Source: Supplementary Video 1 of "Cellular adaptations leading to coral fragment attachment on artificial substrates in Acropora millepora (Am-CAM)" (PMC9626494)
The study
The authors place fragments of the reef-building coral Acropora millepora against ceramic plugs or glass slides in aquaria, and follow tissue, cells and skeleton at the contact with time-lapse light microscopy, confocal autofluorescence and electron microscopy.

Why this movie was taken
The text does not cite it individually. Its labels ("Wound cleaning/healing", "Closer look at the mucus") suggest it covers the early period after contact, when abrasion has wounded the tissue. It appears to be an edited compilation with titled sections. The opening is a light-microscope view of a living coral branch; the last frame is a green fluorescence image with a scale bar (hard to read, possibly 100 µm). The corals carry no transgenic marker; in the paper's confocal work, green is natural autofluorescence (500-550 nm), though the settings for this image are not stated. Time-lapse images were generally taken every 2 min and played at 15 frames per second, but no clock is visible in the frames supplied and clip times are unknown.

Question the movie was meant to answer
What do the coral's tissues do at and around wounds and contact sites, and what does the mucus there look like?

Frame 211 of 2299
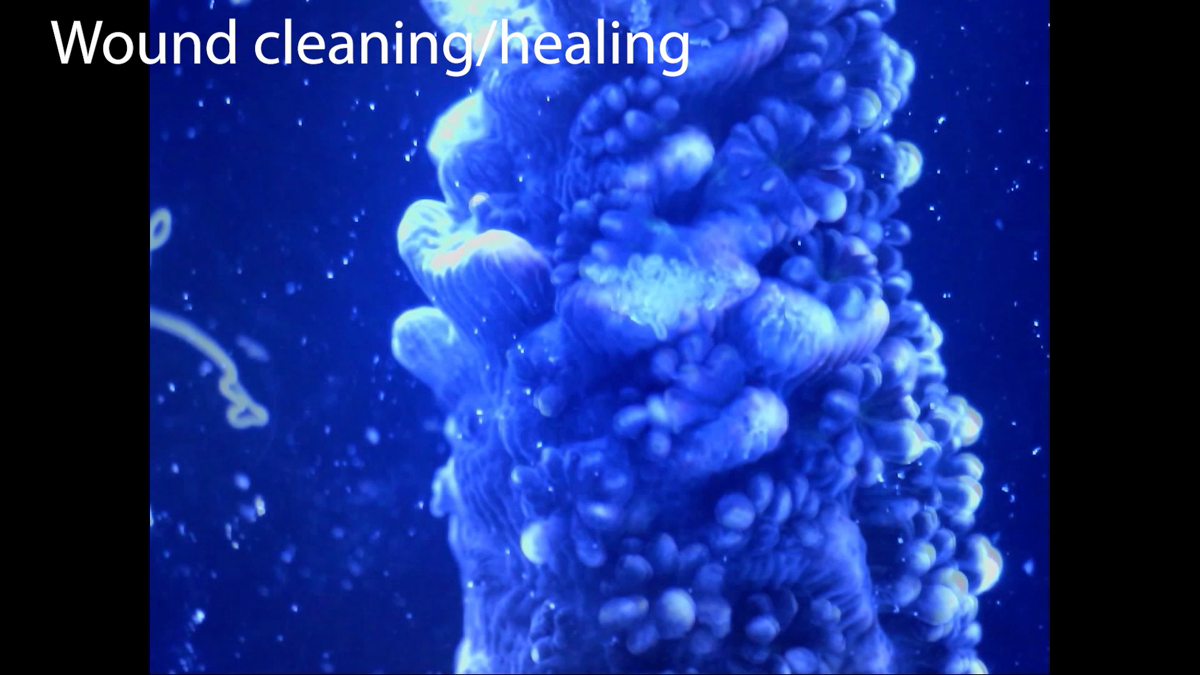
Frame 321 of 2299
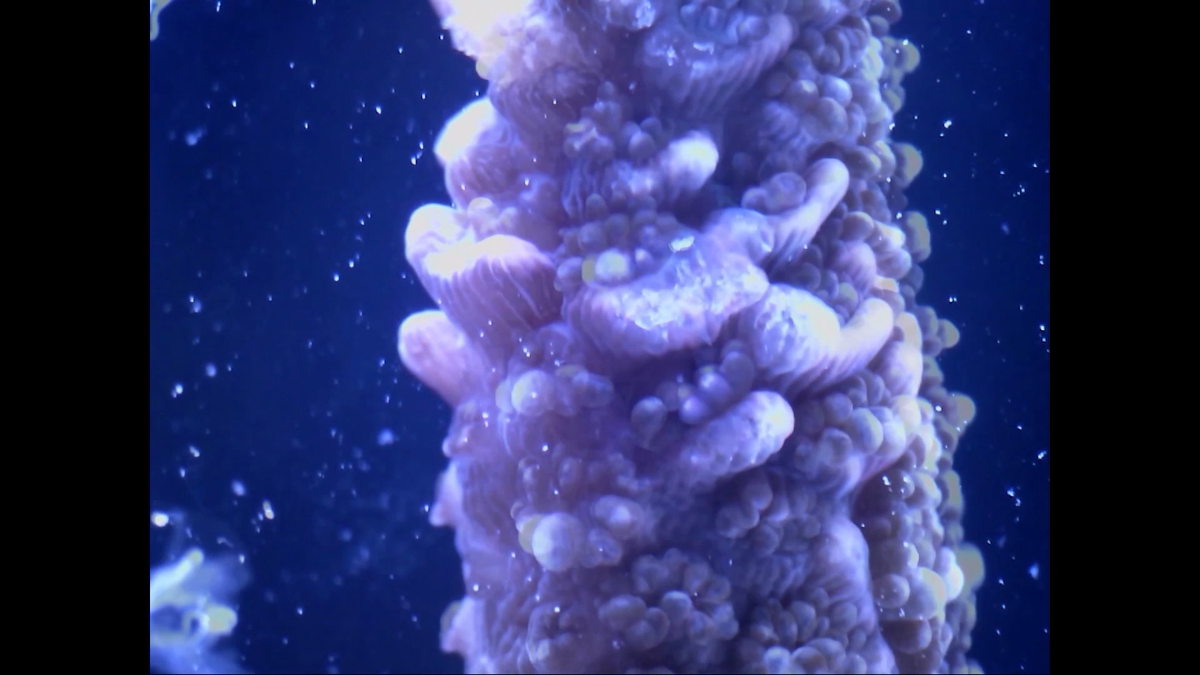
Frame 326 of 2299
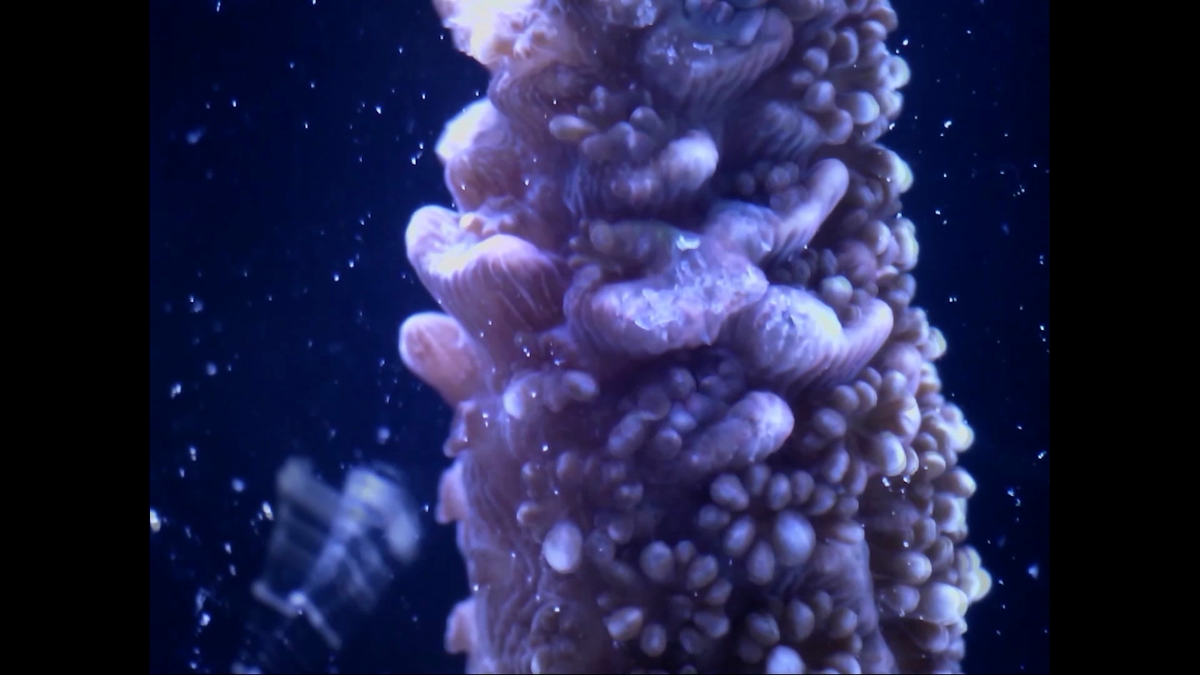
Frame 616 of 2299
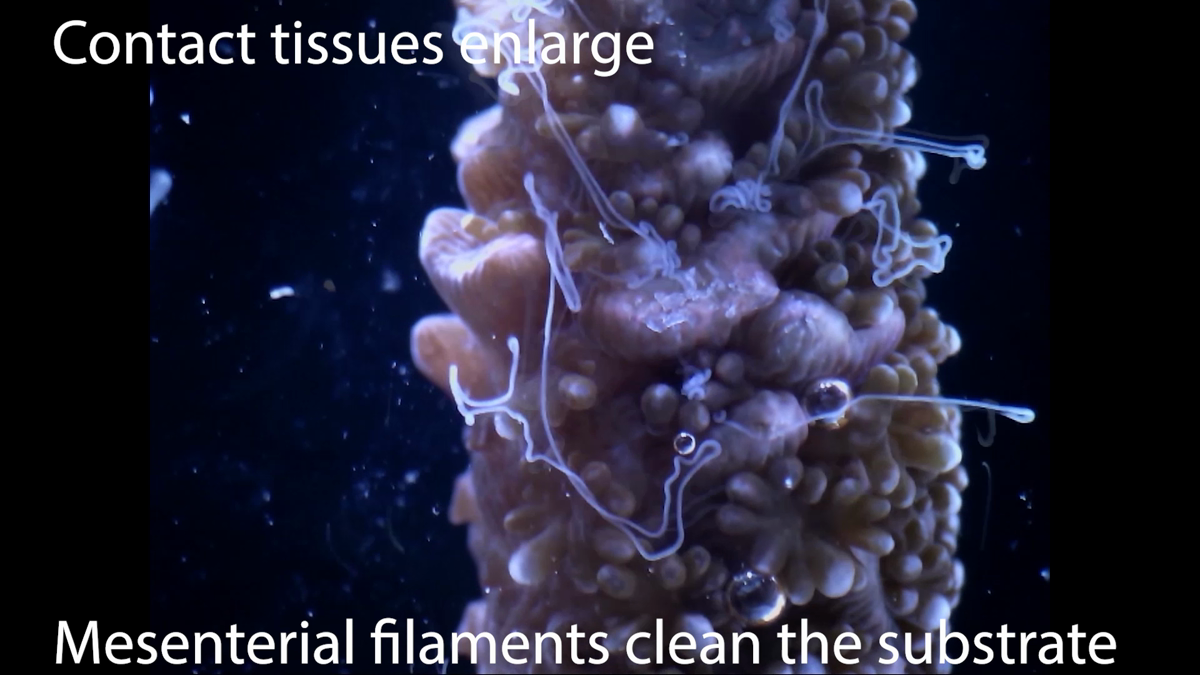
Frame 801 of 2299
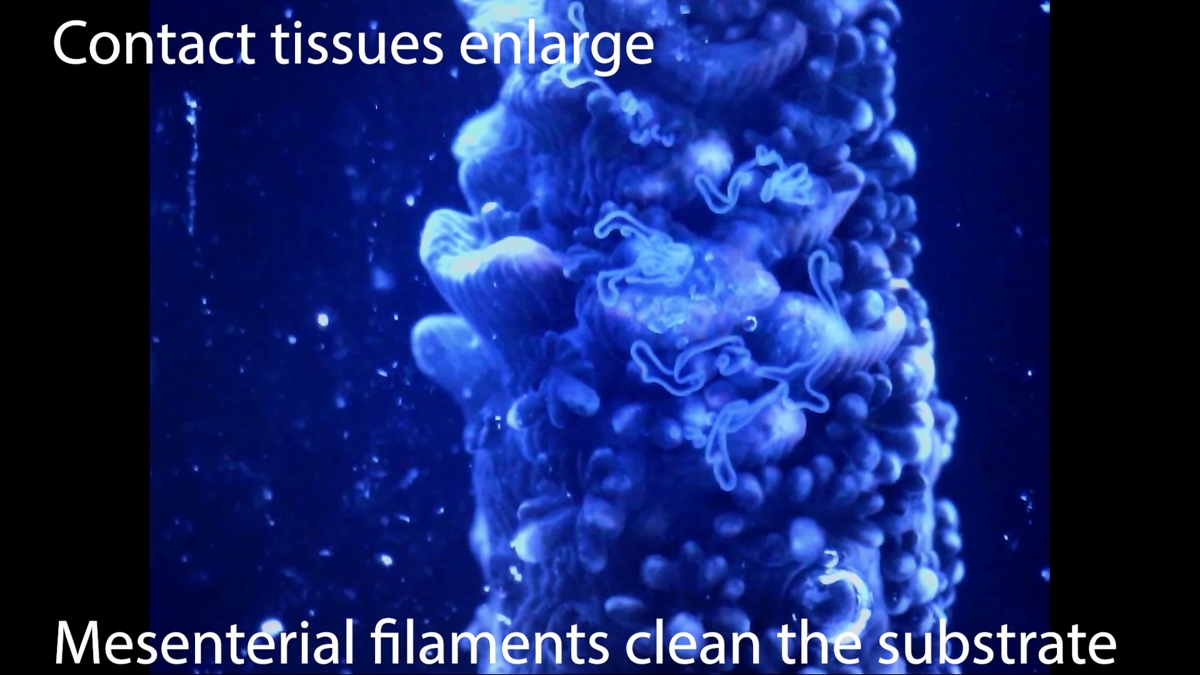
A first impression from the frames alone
Filament deployment escalates from one lit phase to the next, although the large wound has already closed. Seen: early in the first full lit phase (263) few cords are out. Early in the next (919-984) cords cover several corallites and reach past both flanks. Early in the third (1705) loops cover most of the face. The large wound is open in the first and closed in the other two. Inference: a pure wound-cleaning response should fall as the wound seals, so contact with a surface, growing biofilm or the grazers seen later may be the stronger cue. Cuts at night mean the phases are matched only approximately.

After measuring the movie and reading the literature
Coral gut threads increase while the graze heals
In one coral branch pressed against glass, about three times as much digestive thread lay on the coral face in the second filmed light period as in the first, although most of its graze had been covered by then; the source paper already plots this rise, its day-3 peak and its later fall.

The cause proposed by the first reader cannot be tested here: the paper's movies contain no branch with contact but no wound, or wound but no contact. What can be checked is the rise itself, in one branch.

When a coral is pressed against glass, it pushes digestive cords, its mesenterial filaments, out through its body wall. Light colour gives a usable clock, because each lit phase begins blue and turns white after 92-96 frames. At matched times, filament cover on the coral face was higher in phase 2 than in phase 1 at 48 of 50 points, and higher in phase 3 than in phase 1 at 31 of 31. In white light the means were 4.8, 13.1 and 13.9%. The third phase therefore adds little: it exceeded the second at 8 of 8 morning points but only 14 of 21 white-light points. The classifier is poor on held-out blue frames and missed part of one white frame, so the morning step from phase 2 to 3 is tentative. Reach into the left-hand water rose from phase 1 to 2 in blue light, but at only 13 of 24 white-light points, and did not rise further.

The graze is not simply closed. Bare skeleton shows until frame 797; by 905 most is covered, but a round hole is present on the same mound and roughly doubles in width by 1669. The authors label about that place as anchoring tissue in Fig. 2c-d, and Fig. 5b shows a similar ring around exposed skeleton, so it may be an early anchor. Filament cover was also rising while the wound was still open.

The source paper already has the result. Fig. 2e, with stills that appear to be this branch, climbs to a peak at 72 h and falls to near zero by about 108 h. The text reports a significant increase in the first five days, Fig. 1g shows filament activity continuing after wounds are gone, and the Discussion names both wounding and foreign contact as triggers. A follow-up on two other corals reports healing in 1-2 days with filaments active throughout attachment.

Contact, a delayed wound response, anchoring with tissue removal (Fig. 6a) and colonisation all remain open as cues. The later fall in Fig. 2e argues against contact alone. The observation is partly confirmed, its cause is undecided, and little is new beyond the plateau in one branch.

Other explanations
Contributors overlap, so these do not sum to 100%; none is tested by a control.
1. Delayed wound response (about 35% as an important contributor). For: the rise begins with the wound open; Fig. 2e falls after day 3, as wounds disappear in Fig. 1g. Against: cords cover corallites beyond the visible wound.
2. Anchoring and tissue removal at the contact (about 30%). For: the hole on the mound widens; Fig. 2c-d labels about that place 'Anc', and Fig. 5b shows a similar ring of anchored tissue around exposed skeleton, so the hole may be an early anchor rather than leftover wound; Fig. 6a shows massed filament balls during tissue removal, resembling those in phases 2-3. Against: filaments spread far from the hole, and autolysis is listed as starting on day 4 +/- 0.7 and anchoring on day 5 +/- 2.3.
3. Biofilm, ciliates or other colonisers (about 20% as a leading cue). For: the supplement says colonisers populate the mucus biofilm. Against: order not resolved, nothing manipulated.
4. General stress from confinement, handling or lamp (about 15%). No uncontacted control.
5. Lighting or segmentation artefact (under 5% for phase 1 to 2). Against: visible by eye at matched light colour, and present in blue and white. It could explain the small phase 2 to 3 difference.

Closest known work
PMC9626494 (opened; the source): same rise, apparently the same branch, already quantified; it adds the later fall and does not separate wound from contact. Left as new: only a light-matched comparison showing the plateau between phases 2 and 3, a detail of one branch. PMC12567118 (opened, passages; 2025 follow-up): in Pocillopora verrucosa and Montipora mollis contact triggers deployment, wounds heal in 1-2 days and filaments stay active through all attachment phases; same persistence after healing, other species, no matched-day area series in the passages read. PMC5067285 (opened by word search; Acropora hyacinthus wound healing): no match for filaments. PMC6462045 (opened by word search; Pocillopora infection): no match. PMC3161096 (listing only, not opened): Porites wound-healing histology, 0-48 h.

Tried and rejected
Ridge-filter segmentation. A first classifier run gave no output, so it was rerun smaller. Steady escalation over three phases: rejected for white light, 14 of 21 and near-equal means. Steadily increasing reach into the left-hand water: rejected, 13 of 24 white-light times for phase 1 to 2 and 9 of 31 for phase 2 to 3; my earlier flat statement of no flank rise is narrowed, because blue-light times do rise from phase 1 to 2. Complete wound closure. Reading the hole simply as leftover injury: weakened by Figs 2c-d and 5b. Literature searches gave nothing closer than the follow-up paper. Absolute timing from frames was not attempted, as the edit's frame rate is uncertain.

